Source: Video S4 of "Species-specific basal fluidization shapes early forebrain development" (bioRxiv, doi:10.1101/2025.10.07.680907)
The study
The authors grow cerebral organoids from human, ape and mouse stem cells, inject fluorescent oil microdroplets between the cells of the neuroepithelium, and film droplets and nuclei to probe tissue dynamics and mechanics.

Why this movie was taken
It belongs to the perturbation experiments in human organoids (day 10 in the related figure). Left column, "Hu-Aph": treated with hydroxyurea plus aphidicolin, inhibitors of DNA replication (S phase). Right column, "NCAD o/e": constitutive N-cadherin overexpression. Top row: nuclei in the basal region; bottom row: an injected droplet. Green, EGFP-CAAX (membranes); magenta, mCherry-NLS (nuclei); red, droplet. No unperturbed control is shown. Live confocal imaging. The rows have different clocks, printed on the left panels: top 0 to 140 min (about 10 min per frame), bottom 0 to 70 min (about 5 min per frame). The right panels have no clock and presumably follow their row. Scale bars 10 µm.

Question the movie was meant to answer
How do nuclei and droplets behave over time under each of these two perturbations?

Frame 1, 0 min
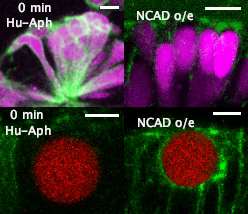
The neuroepithelium is a pseudostratified sheet: each progenitor spans it from an apical N-cadherin junction to the basal side, and its nucleus shuttles along that axis with the cell cycle. Nuclei move apically in G2, divide at the apical surface and drift back in G1, partly pushed by neighbours. This traffic should stir the tissue and jostle anything wedged between cells. An oil droplet rounds up by interfacial tension, so its displacement reports tissue motion and its deformation reports uneven stress. Blocking S phase stops G2 migration and, in zebrafish retina, also slows the random nuclear movements of G1 and S [PMC7538155]; extra N-cadherin probably tightens cell-cell coupling.

At the start, the Hu-Aph progenitors taper toward a common membrane-rich focus, presumably the apical centre, with nuclei crowded basally. Dark spaces beside a thin, bent cell most likely hold unlabelled neighbours or fluid: untreated human tissue in the same study shows similar gaps, so drug-induced death need not be invoked. mCherry also fills the processes, so nuclear outlines are blurred there. In the N-cadherin tissue, elongated nuclei stand side by side near the presumed basal border, aligned with the cell axis. Both droplets, nearly 20 µm wide, are nearly round, so no strong stress anisotropy is evident; membranes hug the N-cadherin one. Movement cannot be judged yet.

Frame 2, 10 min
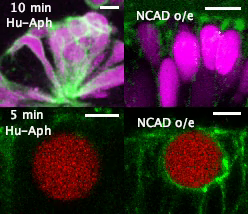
The N-cadherin-overexpressing progenitors still move their nuclei: one narrow nucleus slid about 4 µm away from the presumed basal border in 10 min, while a neighbour shifted 1 to 2 µm the other way and the outermost of the bright group barely moved. Uniform drift cannot produce such opposed steps, so extra adhesion has not locked the nuclei together. The speed, near 0.4 µm/min, would suit active apical transport in G2, but the cycle phase is unknown. The nucleus between them brightened, more likely entering focus than making more mCherry.

The Hu-Aph progenitors keep their arrangement, with only slight changes among the basal nuclei, as expected if replication arrest holds them short of G2, though 10 min is too short to conclude that.

Over 5 min each droplet moved roughly 1 to 1.5 µm and stayed round. Membranes beside the N-cadherin droplet shifted with it, suggesting whole-tissue or sample drift rather than local pushing.

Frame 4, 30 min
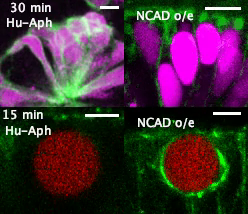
The N-cadherin-overexpressing progenitors keep moving their nuclei individually, but in smaller steps. The narrow nucleus that made the 4 µm slide has gone only about 1.5 µm further toward the apical side in 20 min, so its movement is intermittent. Between 20 and 30 min the large nucleus beside it also shifted apically, by 1 to 2 µm, while the next one edged basally; they may be yielding space to each other in the packed tissue. The large nucleus now tapers apically, as if pulled or squeezed into a narrow gap, but a tilt could look similar. The outermost bright nucleus dimmed, probably by leaving focus.

The Hu-Aph progenitors hold their arrangement: the basal nuclei and the bent cell barely shift, still compatible with replication arrest.

Both droplets stay nearly round and move about 1 to 1.5 µm in 10 min. Membranes around the N-cadherin droplet move with it and form a more complete sheath, probably a focus change, so drift remains the simpler reading.

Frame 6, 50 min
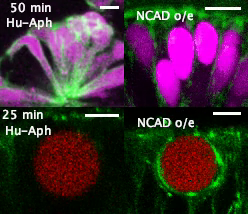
The N-cadherin-overexpressing progenitors now let their nuclei go back and forth. By 40 min the large nucleus had slid about 1 to 2 µm basally and its apical end had blunted, while the neighbour on its basal side pushed its apical end down by nearly 2 µm. By 50 min the neighbour had pulled back and the large nucleus had stretched apically and tapered again. This reciprocal motion fits nuclei trading space in a packed sheet, though tilt could contribute. The narrow nucleus, too, has retreated about 1 µm basally. That weakens my earlier suggestion of G2 transport: in zebrafish retina G2 transport is persistent and movement in other phases changes direction at random [PMC2791877], although apical migration in mouse forebrain does pause [PMC11659106]. Passive jostling now seems at least as likely.

The Hu-Aph progenitors' nuclei still barely move. The thin membrane beyond the bent cell's outer end faded, through retraction or loss of focus.

Over 10 min the Hu-Aph droplet stayed essentially in place. The N-cadherin droplet swung about 2 µm sideways by 20 min and came back about 1.2 µm by 25 min, leaving a net shift near 1 µm. Its sheath and the fibres below it swung too, so the tissue or the whole sample rocked. Both remain nearly round.

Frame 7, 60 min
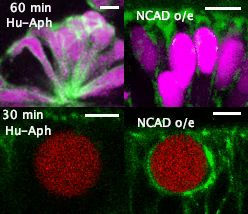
The N-cadherin-overexpressing progenitors' nuclei now advance apically together: the two large nuclei each shift about 1.5 to 2 µm in 10 min, and their dimmer neighbours seem to follow. The membrane-rich basal zone above them widens by about half in the same interval. Such a shared step suggests drift, a changed focal plane or bulk tissue movement more than individual transport. The narrow nucleus, however, goes about 3 µm, gaining 1 to 2 µm on its neighbours, so real relative motion continues. Its net progress is apical despite the earlier retreat, so stop-and-go G2 transport is back in play beside passive jostling. Both large nuclei also look about 1 µm longer, through squeezing or the changed plane.

The Hu-Aph progenitors keep their basal nuclei and apical focus in place, with only slight bending of the thin cell, still consistent with S-phase arrest.

In 5 min the N-cadherin droplet travels sideways about 3.7 µm, its largest step yet. Its sheath and membrane spots along the tissue border shift the same way, the spots by about 2.5 µm, so tissue flow or sample drift accounts for most of the step and roughly 1 µm is the droplet's own. The Hu-Aph droplet moves only about 0.3 µm. Both stay round.

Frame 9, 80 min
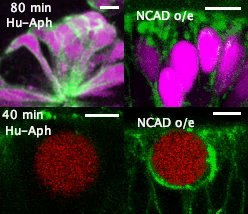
The N-cadherin-overexpressing progenitors' nuclei keep shuffling past one another. The large nucleus barely moves at first, then slides about 2 µm apically between 70 and 80 min, ending about 1 µm shorter. Meanwhile the narrow nucleus beside it slips about 1 µm basally. The neighbour on the other side hops 1 to 2 µm basally by 70 min and then returns. These opposed moves look like local exchange of space, and the narrow nucleus's second retreat tips the balance further toward jostling over steady G2 transport. The dim nucleus beyond the narrow one withdraws its basal end by 2 to 3 µm by 70 min, and membrane-rich rounded profiles, present basally from the start, multiply in the space above it, perhaps basal processes filling it or coming into focus.

The Hu-Aph progenitors stay nearly still, except that a nucleus on the flank of the basal cluster rounds out and bulges the tissue outline by 1 to 2 µm. Their droplet moves only about 0.5 µm.

The N-cadherin droplet, still round, rises about 2 µm toward the nearby tissue edge with its sheath, swinging 1 to 2 µm sideways and back, while membranes along that edge hold their level to within 0.5 µm. Whole-sample drift therefore cannot explain the rise; cells around the droplet are probably shifting it.

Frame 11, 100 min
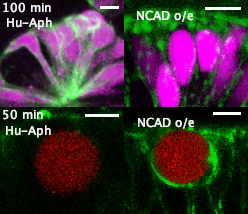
The large nucleus in the N-cadherin-overexpressing tissue reverses, sliding basally about 3 µm at its basal end and 2 µm at its apical end between 80 and 90 min, then pausing. It now lies level with its neighbour, which has moved less than 1 µm net, so cells still slip past each other despite extra adhesion. The narrow nucleus also steps about 1.5 µm basally and stops, perhaps pushing the large one, whose apical end tapers between them. These bursts and reversals fit jostling better than steady cell-cycle transport, though basal return in G1 is also possible.

The Hu-Aph progenitors stay in place. Two basal nuclei gain sharper outlines, probably through focus; nothing indicates apical migration or division.

The N-cadherin droplet shifts back almost 1 µm, then forward about 1.5 µm. Membranes beside it separate slightly, then press closer, so cells may be nudging it, but it remains nearly round. The Hu-Aph droplet moves only about 0.5 µm.

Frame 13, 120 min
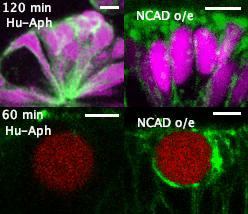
The N-cadherin-overexpressing progenitors now make their largest nuclear rearrangement so far: the narrow nucleus travels about 6 µm basally in 20 min, in two near-equal steps, roughly cancelling its earlier apical gain. The large nucleus moves with it at first, about 2 µm, but then slips back 1 to 2 µm, so a common shift explains only part of the first step. This fits G1 basal return or displacement by unseen neighbours, and makes my earlier G2 transport suggestion unlikely. In the dim cell on the far side, the nuclear bulk now lies more apically behind a thin, mCherry-filled basal process. It may be moving the opposite way, though another nucleus entering focus could look similar.

The Hu-Aph progenitors still show no clear nuclear migration; their softer outlines suggest a focus change. Their droplet shifts about 1 µm and looks smaller and dimmer, probably leaving its midplane rather than shrinking. The N-cadherin droplet moves less than 1 µm with its adjacent membranes. Both remain nearly round, so the larger nuclear traffic is not matched by evident droplet deformation.

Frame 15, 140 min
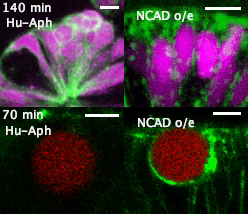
The N-cadherin-overexpressing progenitors still slide past one another as the movie ends. Of the three bright nuclei, the one beside the mCherry-filled basal process moves about 2 µm apically by 130 min, then partly returns. The middle nucleus shifts basally 1 to 2 µm over the final 10 min, its apical end narrowing as if squeezed. Dimming and overlying membrane specks suggest a focus change too, but focus alone would not easily produce these opposed steps. The third blurs into an underlying cell and cannot be followed reliably.

The Hu-Aph progenitors keep their nuclei basal, with no visible division or apical migration over 140 min, as expected for replication arrest, though poor health could also still them. The bent cell thickens slightly.

The Hu-Aph droplet stays put and regains little of its apparent size, still dim, so focus loss or fading dye remains likelier than shrinkage. The N-cadherin droplet moves nearly 2 µm with its sheath while the tissue edge holds level. Both remain nearly round. Untreated human day 10 droplets in the study's other movies wander about 17 to 25 µm within 65 min, far beyond either droplet here, so both tissues look quieter than untreated ones, with one example each.

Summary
Neuroepithelial progenitors span a pseudostratified sheet, anchored by apical N-cadherin junctions. Their nuclei normally travel with the cell cycle, displacing neighbours and perhaps stirring the tissue. The N-cadherin-overexpressing progenitors retained some traffic: one narrow nucleus advanced about 7.5 µm apically by 60 min, paused and reversed, and returned near its starting level by 120 to 140 min. Neighbours made opposed steps of 1 to 3 µm. Jostling or G1 return explains its reversals better than steady G2 transport, but the cycle phase is unknown. The Hu-Aph progenitors kept a basal nuclear cluster and a fixed apical focus for 140 min, with no visible division or long migration; the main change was a flank nucleus rounding out. In zebrafish retina the same drug pair blocks G2 entry, and replication block also slows random nuclear motion [PMC7538155]. Both droplets, nearly 20 µm wide, stayed nearly round for 70 min. The N-cadherin droplet made its largest step, about 3.7 µm sideways, between 25 and 30 min, mostly shared with surrounding membranes, and was never more than about 5 µm from its start. The Hu-Aph droplet shifted about 2 µm by 15 min, then crept to about 3 µm, nearly all toward the basal side.

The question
Largely answered for droplets, partly for nuclei. Under Hu-Aph, nuclei stay basal with only small changes (top row, 0 to 140 min), and the droplet steps about 0.4 µm per 5 min. Under N-cadherin overexpression, nuclei slip past neighbours and reverse (compare 0, 60, 100 and 140 min), while the droplet steps about 1.4 µm per 5 min without evident deformation (bottom row, 0, 30 and 70 min). Much of that may be tissue or sample drift. No control is in this movie, but untreated human day 10 droplets in the study's other movies step 3 to 4 µm per 5 min and wander about 17 to 25 µm, mainly along the surface, whereas a gorilla day 10 droplet steps about 0.4 µm. Both perturbed droplets are therefore less mobile than the untreated human examples. For nuclei the contrast is less sure: one untreated human nucleus climbs about a nuclear length in 40 min, against roughly half a length for the busiest N-cadherin nucleus. Each condition has one field per row, the Hu-Aph nuclei are shown at about half the magnification, and focus changes, so small shifts there could be missed.

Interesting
1. Nuclei slide despite extra N-cadherin, perhaps because adhesion concentrates at apical junctions and leaves lateral contacts slippery. The sliding is fairly certain; the explanation is a guess. Map N-cadherin along the cells, and track nuclei in three dimensions with a cell-cycle reporter and matched controls.

2. The basal zone of rounded EGFP-CAAX profiles in the N-cadherin tissue roughly triples in area by 130 min, with the first jump at 60 min, and specks overlie the nuclei late on as these dim. The profiles could be basal processes entering focus as the plane drifts, swollen processes, vesicles or light-induced blebs. The spread is clear, its cause uncertain. Take stacks, vary light dose, and image sparsely labelled cells with a death marker.

3. A nucleus on the flank of the Hu-Aph cluster rounds out and pushes the tissue outline 3 to 4 µm outward by 80 min, while the apical focus holds within about 1 µm. It could be a swelling cell, slow crowding of nuclei that cannot leave, or a nucleus entering the plane. The bulge is fairly certain. The dark space beside the bent cell blunts at its tip without clearly changing in area, and untreated human tissue has similar spaces. Use stacks, a whole-membrane dye and an extracellular tracer.

